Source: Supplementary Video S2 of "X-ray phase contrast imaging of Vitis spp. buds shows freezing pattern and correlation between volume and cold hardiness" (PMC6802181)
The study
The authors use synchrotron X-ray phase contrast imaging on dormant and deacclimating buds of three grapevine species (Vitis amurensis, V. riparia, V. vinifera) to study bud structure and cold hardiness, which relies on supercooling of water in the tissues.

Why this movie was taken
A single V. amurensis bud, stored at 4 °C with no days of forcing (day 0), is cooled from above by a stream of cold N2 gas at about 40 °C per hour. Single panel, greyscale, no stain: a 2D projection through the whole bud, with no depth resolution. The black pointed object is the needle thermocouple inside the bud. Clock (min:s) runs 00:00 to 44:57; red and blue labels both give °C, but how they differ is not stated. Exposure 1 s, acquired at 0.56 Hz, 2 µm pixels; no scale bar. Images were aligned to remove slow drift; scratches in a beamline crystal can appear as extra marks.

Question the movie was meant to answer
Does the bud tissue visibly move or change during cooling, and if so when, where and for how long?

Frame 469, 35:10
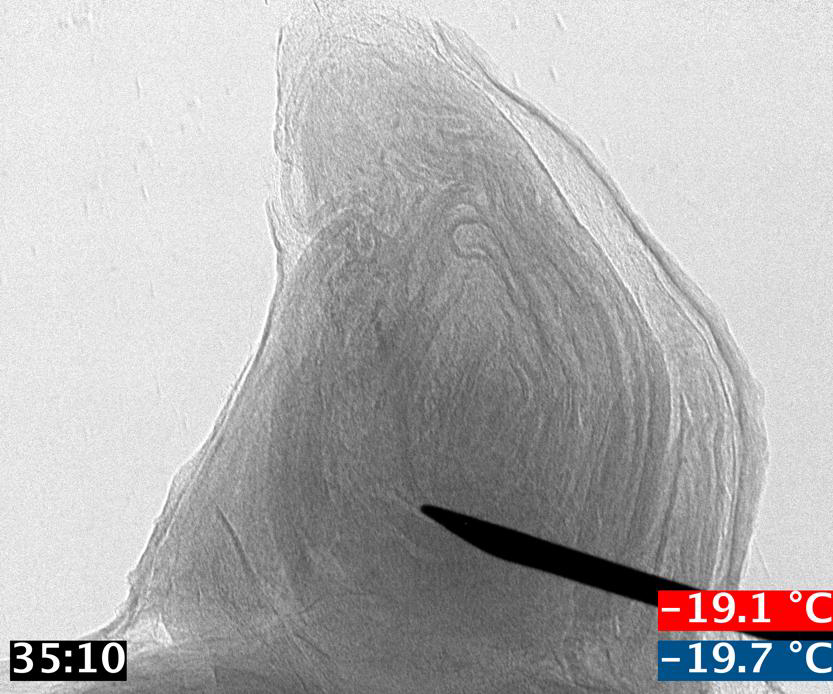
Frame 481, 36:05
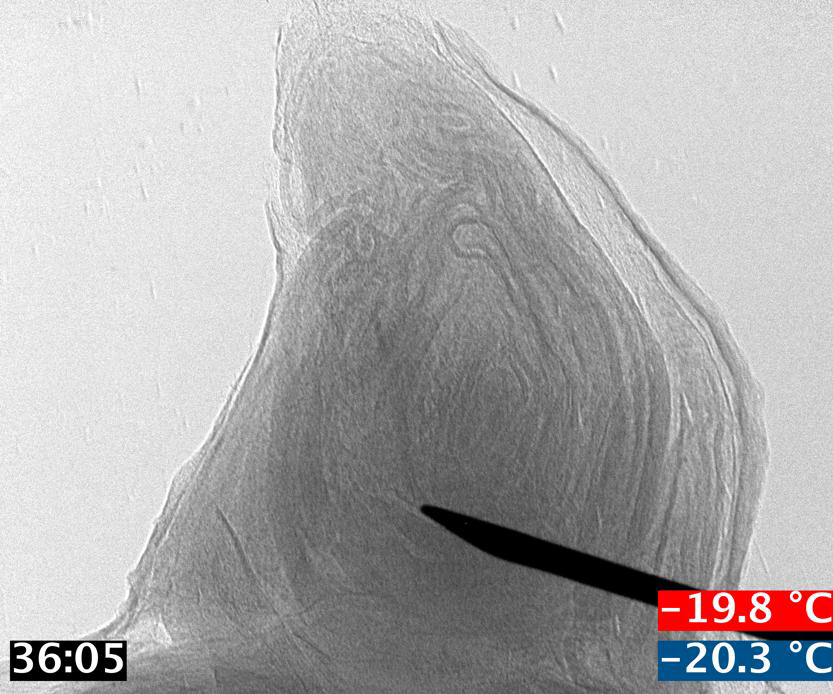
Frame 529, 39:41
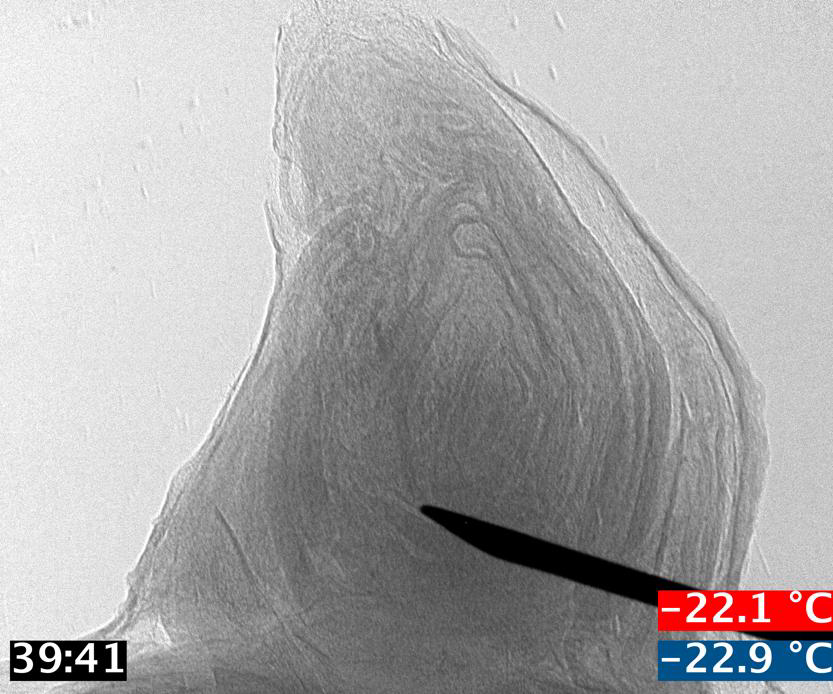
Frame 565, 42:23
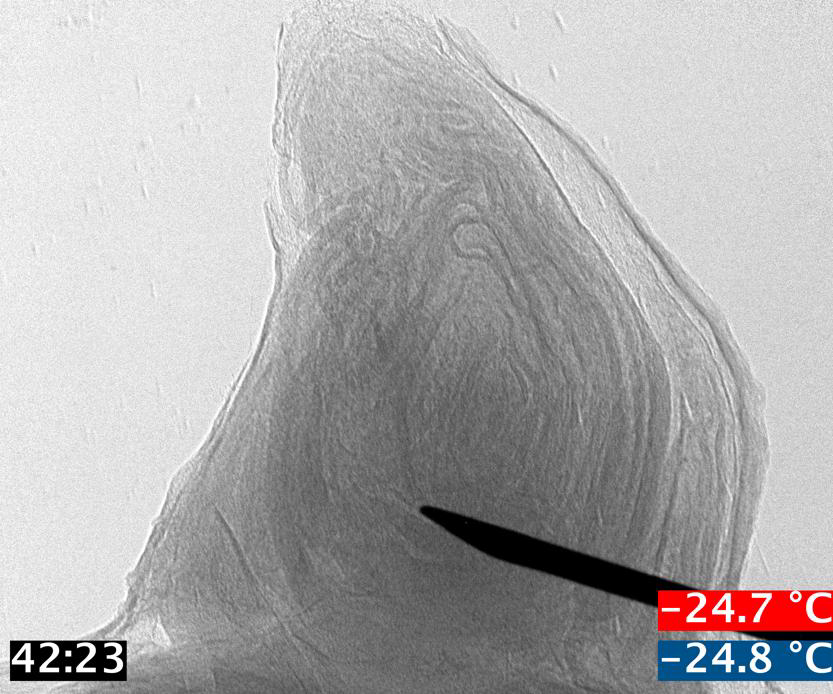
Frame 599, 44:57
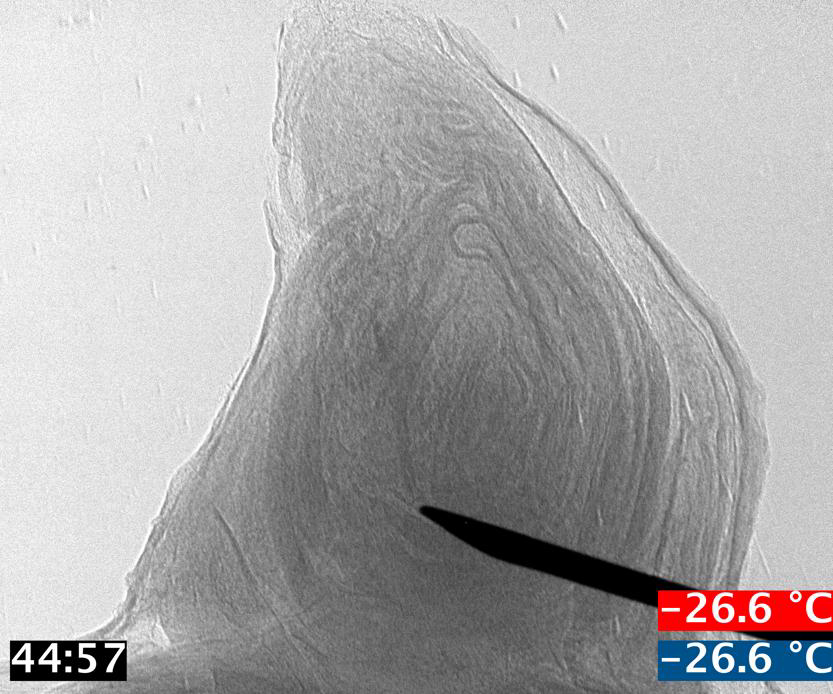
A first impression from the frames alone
A second, smaller freezing event moves a different set of tissues. At 39:14 the excess rises from 0.2 to 1.6 °C in a single step, after the first heat had almost vanished. The needle-flank scale steps outward and the tip begins to lean, but the core does not swell again. Some water therefore survived about 5 °C and seven minutes beyond the first event, which implies a barrier, a different organ or a different solute content. A sharp rise means good thermal contact, but the metal shaft crosses the moving flank, so a peripheral source could still register quickly.

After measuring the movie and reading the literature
Second, smaller freeze traced to bud's right flank
In one grapevine bud, seven minutes after the main shoot froze, a small region beside it, possibly a back-up bud, jumped outward together with a second small burst of heat, while the main shoot stayed almost still.

What cannot be tested comes first: there is one V. amurensis bud, one projection and one thermocouple, with no viability score and no tomogram after freezing. Organ identity and cause are therefore inferred.

A grapevine winter bud holds a large primary shoot and small accessory buds at its sides. Here the primary froze at 32:10 and a smaller burst of heat came at 39:14: 0.2 °C above the drawn baseline at frame 522, 1.6 at 523. The paper reports it, assigns it to the secondary bud, calls it independent and suggests a barrier. That part is not new.

The paper does not give the place. Tracking relative to the core, a patch between the primary's scales and the outer scale on the needle side was motionless until frame 522, then moved out 0.38 px at 523 and 1.2 by 530. Its six-frame step, 0.92 px, compares with at most 0.25 in 52 null windows. Of 256 patches over the bud, 30 stepped; 28 lie on that flank and two on a thin line over the core edge. Core texture fell to 0.864 at the first event but stayed at 0.980 at the second; the flank patch fell to 0.946, then to 0.920.

Tomography of the same bud marks an accessory bud in a matching pocket and of matching size (by eye, azimuth unverified). Freezing of that bud is the simplest reading. The body seems pushed outward from its inner side, so ice in scales or in the pocket remains a rival.

Several measurements count against parts of the finding. The tip was already moving faster by frame 513, and peaked about 80 s after the heat; the paper's late unfolding of distal scales covers this. The opposite base moved at 486-492, not at the event. The flank patch moved again at 585-590 (0.51 px) without visible heat, so only 1 of its 2 late episodes is tied to heat, and movement alone does not prove freezing. The red label looks interpolated.

One of three buds shows a second event. S1 has what looks like an accessory bud but stopped at -11.4 °C; S3 reached -26.3 °C with none.

Conclusion: the second freeze and barrier idea are published. Placing it on the right flank is well supported for this bud; naming the tissue an accessory bud is about 0.6. The movie does not separate a barrier from solutes or lack of a nucleator.

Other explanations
1. Ice formed in scale tissue or in the pocket rather than in the bud body. For: stretching at the inner side of the body; Fig 4a shows scales there too. Against: the moved area matches the body's size. About 0.22.
2. Mechanical slip of tissue loaded by the first freezing, with the heat coming from elsewhere. For: the same patch moved at 585-590, and the left base at 486-492, both without visible heat. Against: same-frame timing with a 1.4 °C rise, which slip cannot supply. About 0.08 for this event; likely for the base movement. A later, smaller freeze below label resolution could also explain 585-590; untested.
3. Last part of the primary freezing. Against: core displacement at most 0.08 px in its inner right scales and texture 0.980 against 0.864 at the first event. About 0.08.
4. Alignment artefact or needle motion. Against: needle-core relative motion about 0.1-0.3 px, null windows at most 0.25 px, the step is local. Below 0.02.
5. The tip lean is caused by the second freeze. Against: it started earlier. The paper attributes movement until about 41:00, distal scales last, to the first freeze. That the second event accelerated it is not excluded.

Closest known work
Nearest: PMC6802181 (opened), the same movie and exotherm, assigned to the secondary bud and a barrier. What is left as new is only the location and timing of the moving tissue.
PMC2788418 (opened passages): synchrotron X-ray of freezing insect larvae; one gut froze 67.6 s after freezing began and was located by frame subtraction, without a second exotherm. Same kind of result in an animal.
PMC10889910 (opened passages): grape secondary buds survive winter more often than primaries; no freezing images.
PMC11140083 (opened passages): pictures a dead primary with living secondary and tertiary buds; no freezing dynamics.
PMC5725666 (opened passages): ice barrier around supercooled Picea bud primordia.
PMC6521125 (opened passages, aims and methods): freezing patterns around buds of 37 species.
PMC9115472 (abstract opening only): ice barrier at the cranberry bud base.

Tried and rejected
Whole-frame differences did not single out the event. A first label subtraction lost a minus sign; corrected in a check. Rejected: base movement as part of the event (timing); tip lean as its consequence (earlier onset); renewed core swelling (none, by a measure that detects the first event). Mean intensity in the patch (153.1, 150.4, 152.1) was inconclusive because the core shifted the same way more weakly. A mirror test on the left pocket found no step. No second event in S1 or S3. Counting flank-patch episodes over frames 110-595 gave two outside the first event and its tail: 520-528 with heat, 585-590 without. Searches returned no located accessory-bud freezing in grape.

